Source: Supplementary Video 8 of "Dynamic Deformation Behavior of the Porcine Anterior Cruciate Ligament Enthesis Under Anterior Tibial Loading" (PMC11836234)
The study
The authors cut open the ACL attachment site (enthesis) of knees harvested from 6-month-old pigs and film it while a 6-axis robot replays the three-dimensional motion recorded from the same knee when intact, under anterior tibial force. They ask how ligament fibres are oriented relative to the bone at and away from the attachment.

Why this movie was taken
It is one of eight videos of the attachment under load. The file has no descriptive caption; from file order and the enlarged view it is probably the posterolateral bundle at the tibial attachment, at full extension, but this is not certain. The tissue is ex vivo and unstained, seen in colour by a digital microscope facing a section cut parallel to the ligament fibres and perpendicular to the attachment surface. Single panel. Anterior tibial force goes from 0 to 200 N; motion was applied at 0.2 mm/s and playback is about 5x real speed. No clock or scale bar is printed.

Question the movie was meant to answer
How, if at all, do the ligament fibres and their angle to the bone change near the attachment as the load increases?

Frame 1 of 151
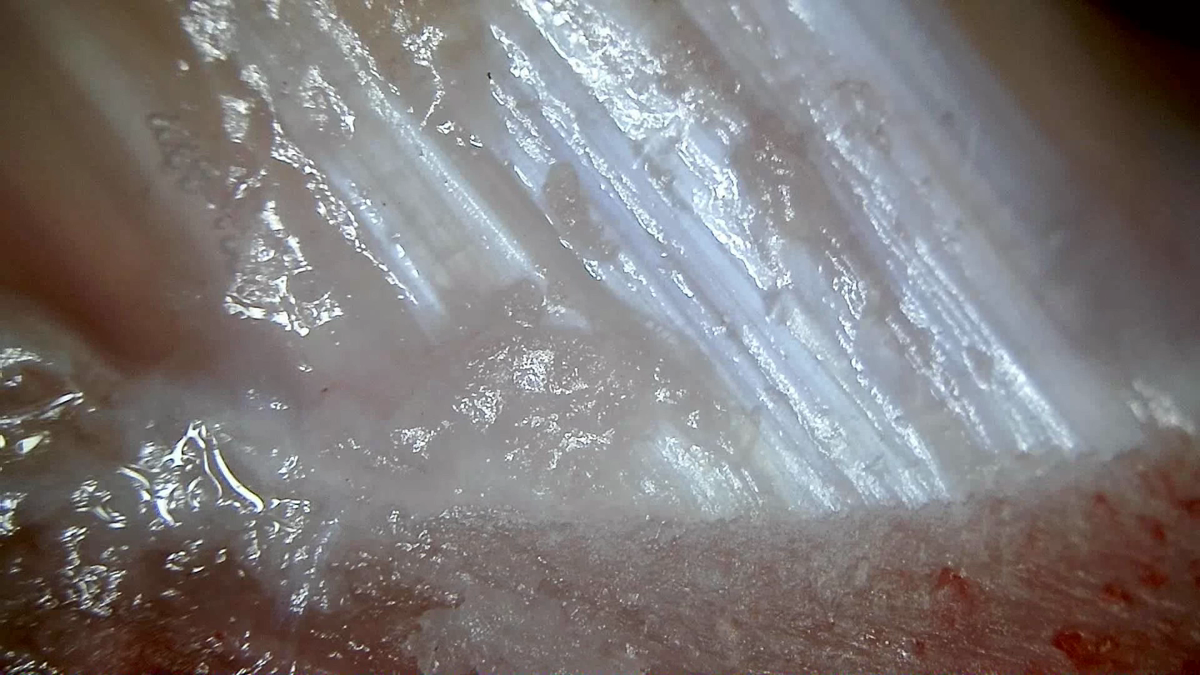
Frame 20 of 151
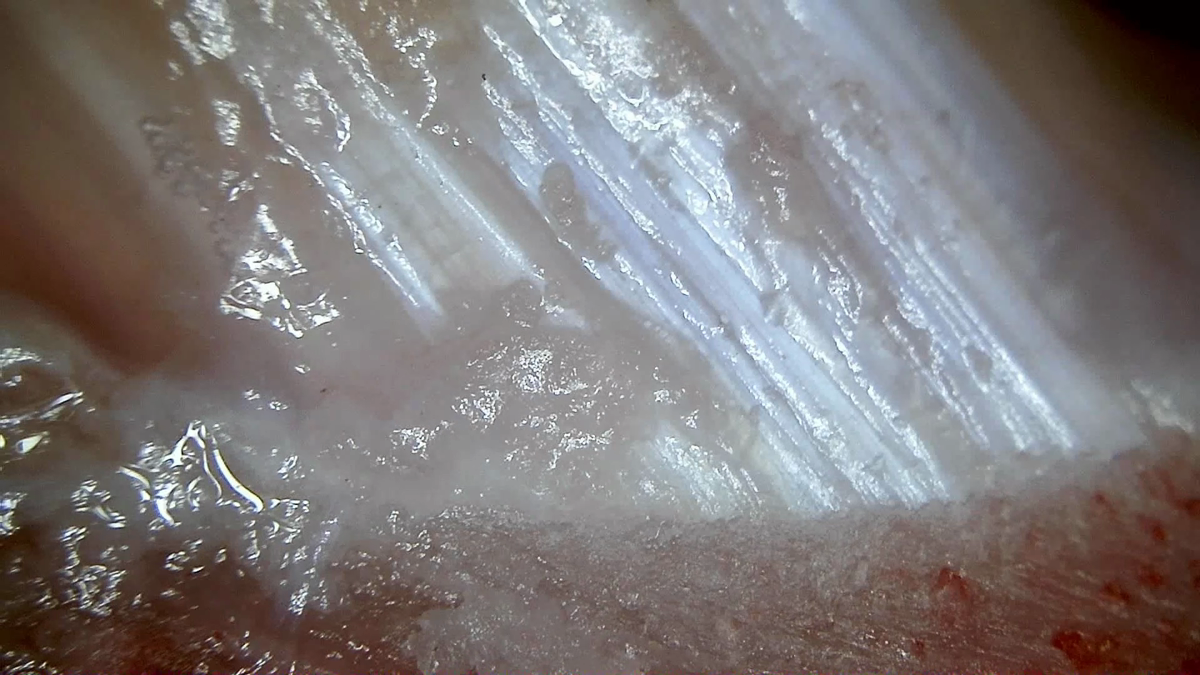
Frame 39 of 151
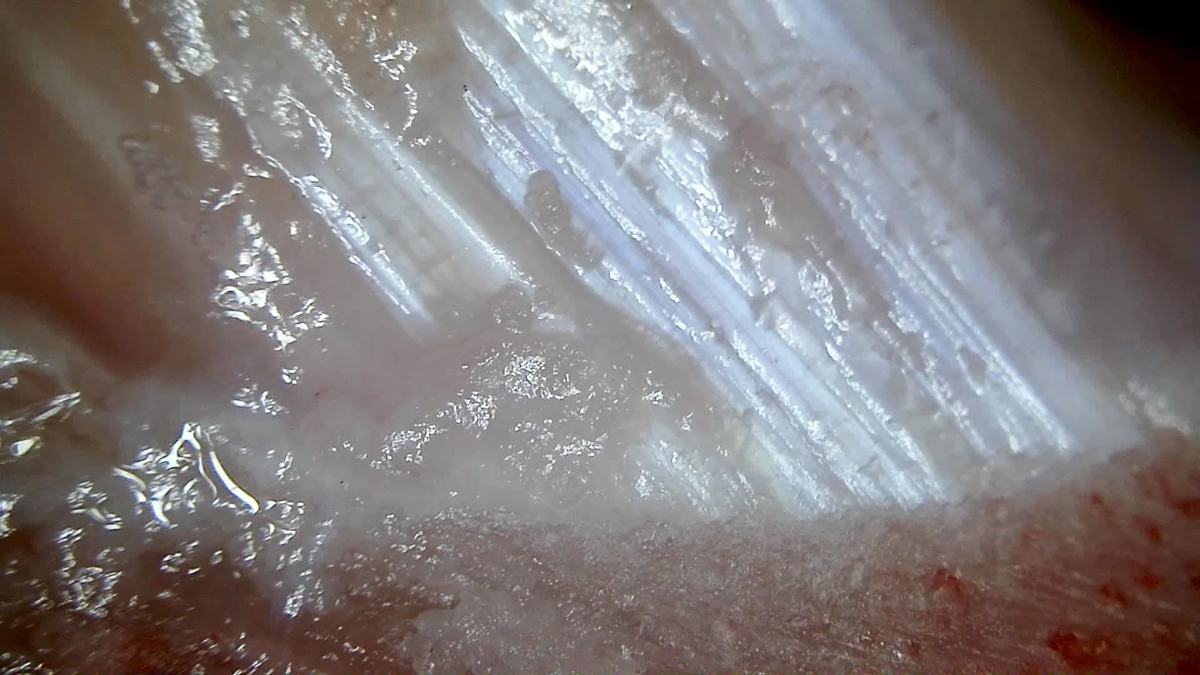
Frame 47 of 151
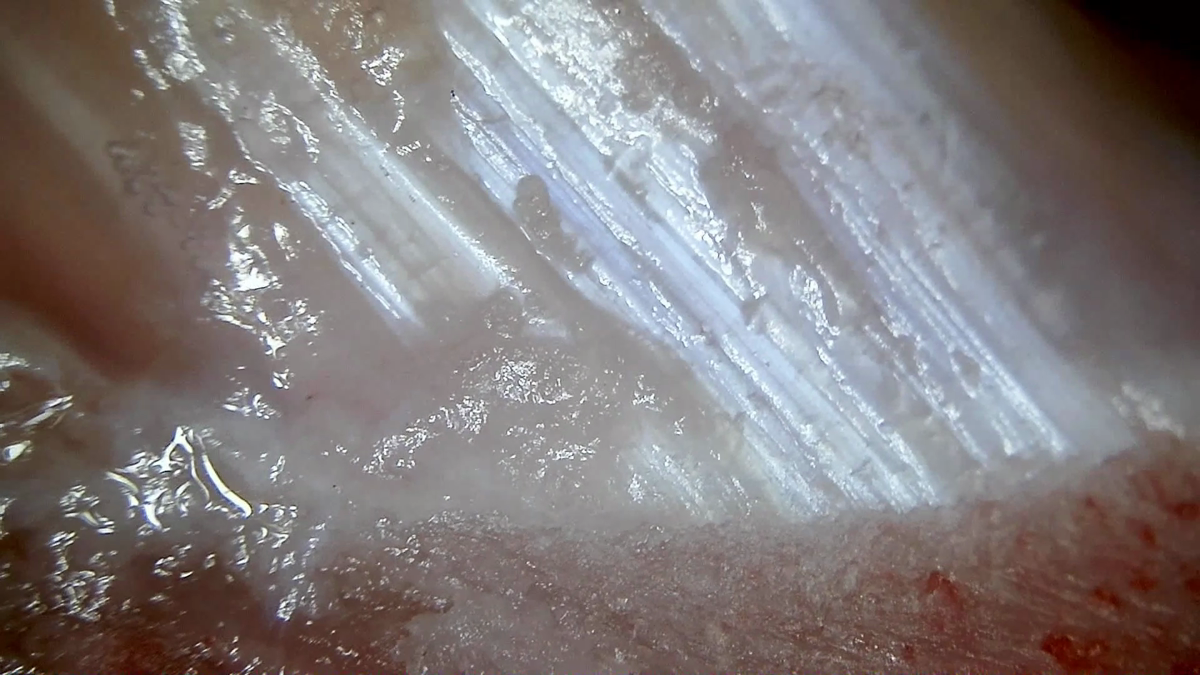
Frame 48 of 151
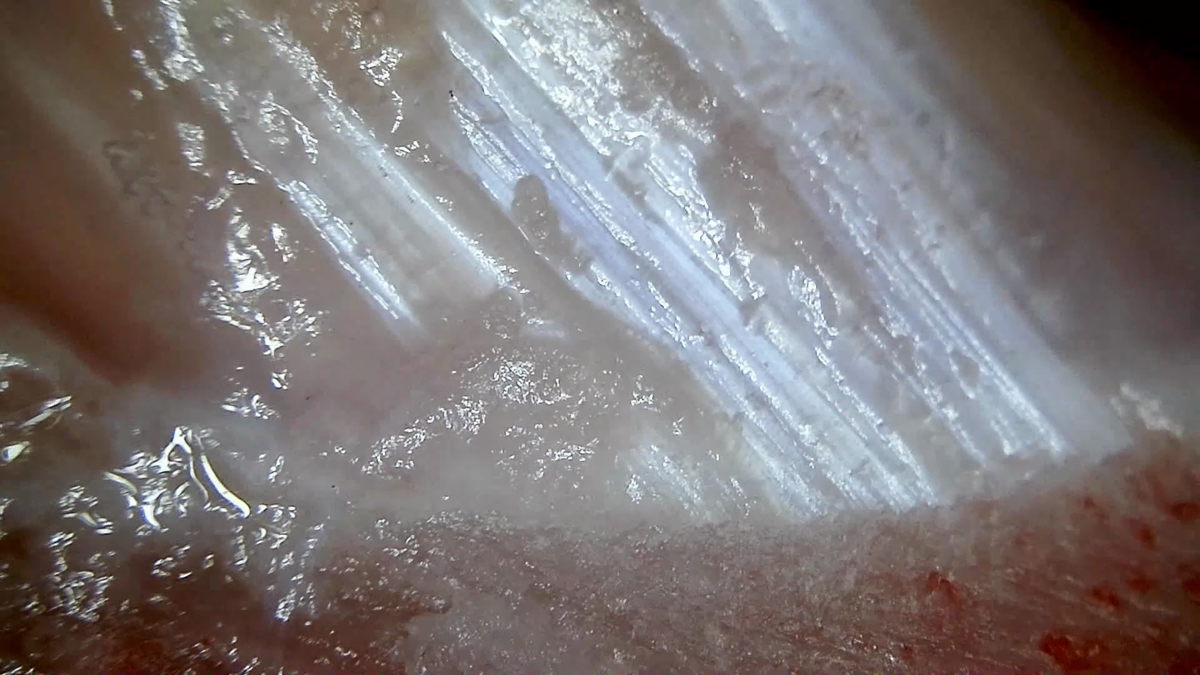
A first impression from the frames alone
Lean is front-loaded, and the bone starts travelling only after much of it has happened. The frames show marrow spaces almost still early on while the fascicles turn. From about frames 39-48 the bone takes up most of the shared travel and the lean slows. A ligament that first rotates at low resistance, then tautens and pulls on a slightly compliant mount, would give this order (inference). So would a change of direction in the prescribed robot path. If mechanical, the turning point is a visual marker of when this attachment becomes engaged.

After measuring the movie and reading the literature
Ligament swings first; bone drifts later
In all 6 films examined of loaded pig knee ligaments, the ligament began to move while the bone beside it stayed still, and the bone drifted only later, possibly because the tightening ligament bent the bone and its mount, which has not been tested.

What the film would need in order to prove a cause is missing: there is no synchronised force trace, unloading run or cut-ligament video. What follows separates what is seen from what is inferred.

Seen. In the main movie the fascicles swing toward the bone surface from about frame 9 while the bone barely moves: 0.3 px by frame 20 and 4.6 px by frame 39, when an upper fascicle has already shifted 22 px relative to bone. Bone travel builds gradually and then runs at about 1.4 px per frame to a total of 149 px, roughly 0.4 mm by the published bar (inference). In 3 of 3 chords the lean is 34-37% complete at frame 39 and 46-50% at frame 48, and its rate falls about fourfold for the longest chord. Front-loaded is right, but most of the lean follows the start of bone travel. Lengthening lags lean at frames 39 and 48.

Late bone travel appears in 6 of 6 movies, and 11 of 11 ligament patches in the other five start before their bone does. Front-loading is weaker: 5 of 11 patches clearly show it, and movie 4 does not.

Inferred. The likeliest cause is mechanical: slack fibres swing, tauten, then deflect the bone against its shaft, cement and clamp. For it: the microscope rides on the clamps (shown for the femur), sideways drift is toward the ligament's side in 6 of 6 movies, and in movie 4 the background shows no trend and bone drift continues through a femoral reversal. Against it: in 4 of 4 tibial movies the drift also goes downward, away from the ligament; lengthening runs ahead of bone travel; and out-of-plane motion is present. Crimps fade in 8 of 14 patches, and in 5 of those 8 they are half gone before bone reaches 5% of its travel, which is only modest support for an engagement marker. The path turns in movie 3, and geometry alone could slow the lean.

The paper reports crimp loss and AMB angle against force; I found no account of bone drift or this order in the text and Figs 1, 4, 5, 6. Figs 2, 3, 7 and 8 were known by caption only. Bone bending in robotic knee tests is already noted in PMC11782322. What is left as new is the timing, seen in six movies from one study. As a property of the test set-up its biological interest is low; its use as a load marker is untested.

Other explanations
1. Change of direction in the commanded path (about 15% as cause of the bone travel; about 35% as contributor to the slowing lean). For: the femur's path in movie 3 turns at about f30-60, and the downward drift in 4 of 4 tibial movies is not simple pulling. Against: a camera on the bone's own clamp should not see commanded motion (camera placement for the tibia is inferred from Fig. 1's femoral view); in movie 4, the 1 of 1 tested, bone travel starts at f72-78 and continues through a femoral reversal at about f105. Femoral tracks are rough.

2. Camera or holder bending (about 8%). For: long holder arm. Against: static background in movie 4. Movie 3 could not test it because its background lighting changed.

3. Slip of bone in cement or clamp (about 7%). It would also start late; an unloading run would decide, and none is shown.

4. Tracking, focus or editing artefact (under 3%). Against: correlations on the surviving main bone patches stay at 0.78-0.93, patches agree, no frame jump.

5. Geometric slowing of lean as fibres approach the pull direction (about 40% as contributor). It needs no engagement and was not tested.

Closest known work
Nearest: PMC11782322 (opened at passages). Robotic clamped-kinematic knees; says bending of bone specimens in high-load trials made the femoral pot position unrepresentative of motion at the ACL insertion. Same: bone bends relative to its mount under ligament load. Differs: injurious loads, stated as a limitation, no enthesis video. Left as new: only the timing seen here in 6 of 6 movies, at ordinary load.
PMC11836234 (opened): source paper; same movies and crimp loss; no bone drift or order of events found.
PMC11050787 (opened at passages): elastic deformation of a knee simulator's actuators affects calculated ligament forces; no natural ligament.
PMC8546211 and PMC9050773 (search abstracts only): fibre straightening and reorientation, and heel and linear regions; models.
PMC11787117: requested, not in the open collection; not used.

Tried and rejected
Background in movie 3: shading changes, unusable. Small-patch background tracking in movies 3 and 4: jumped along a blurred edge by about 10 px or more. Edge picks in movie 4 scatter by up to 7 px with no trend. Femoral trackers in movie 3 disagree after about f60; only early motion is used. Crimp contrast: 6 of 14 patches did not fall clearly, some rose, probably from glints. Several ligament patches in movies 3, 5 and 7 move forward then back, so 'percent of travel' is a crude measure there. Movie 5's 2% onset at f3 and movie 4's at f30 are start-up shift and noise, so 5-10% and hinge values are used. Bone patch at (1065,640) was too near the edge.

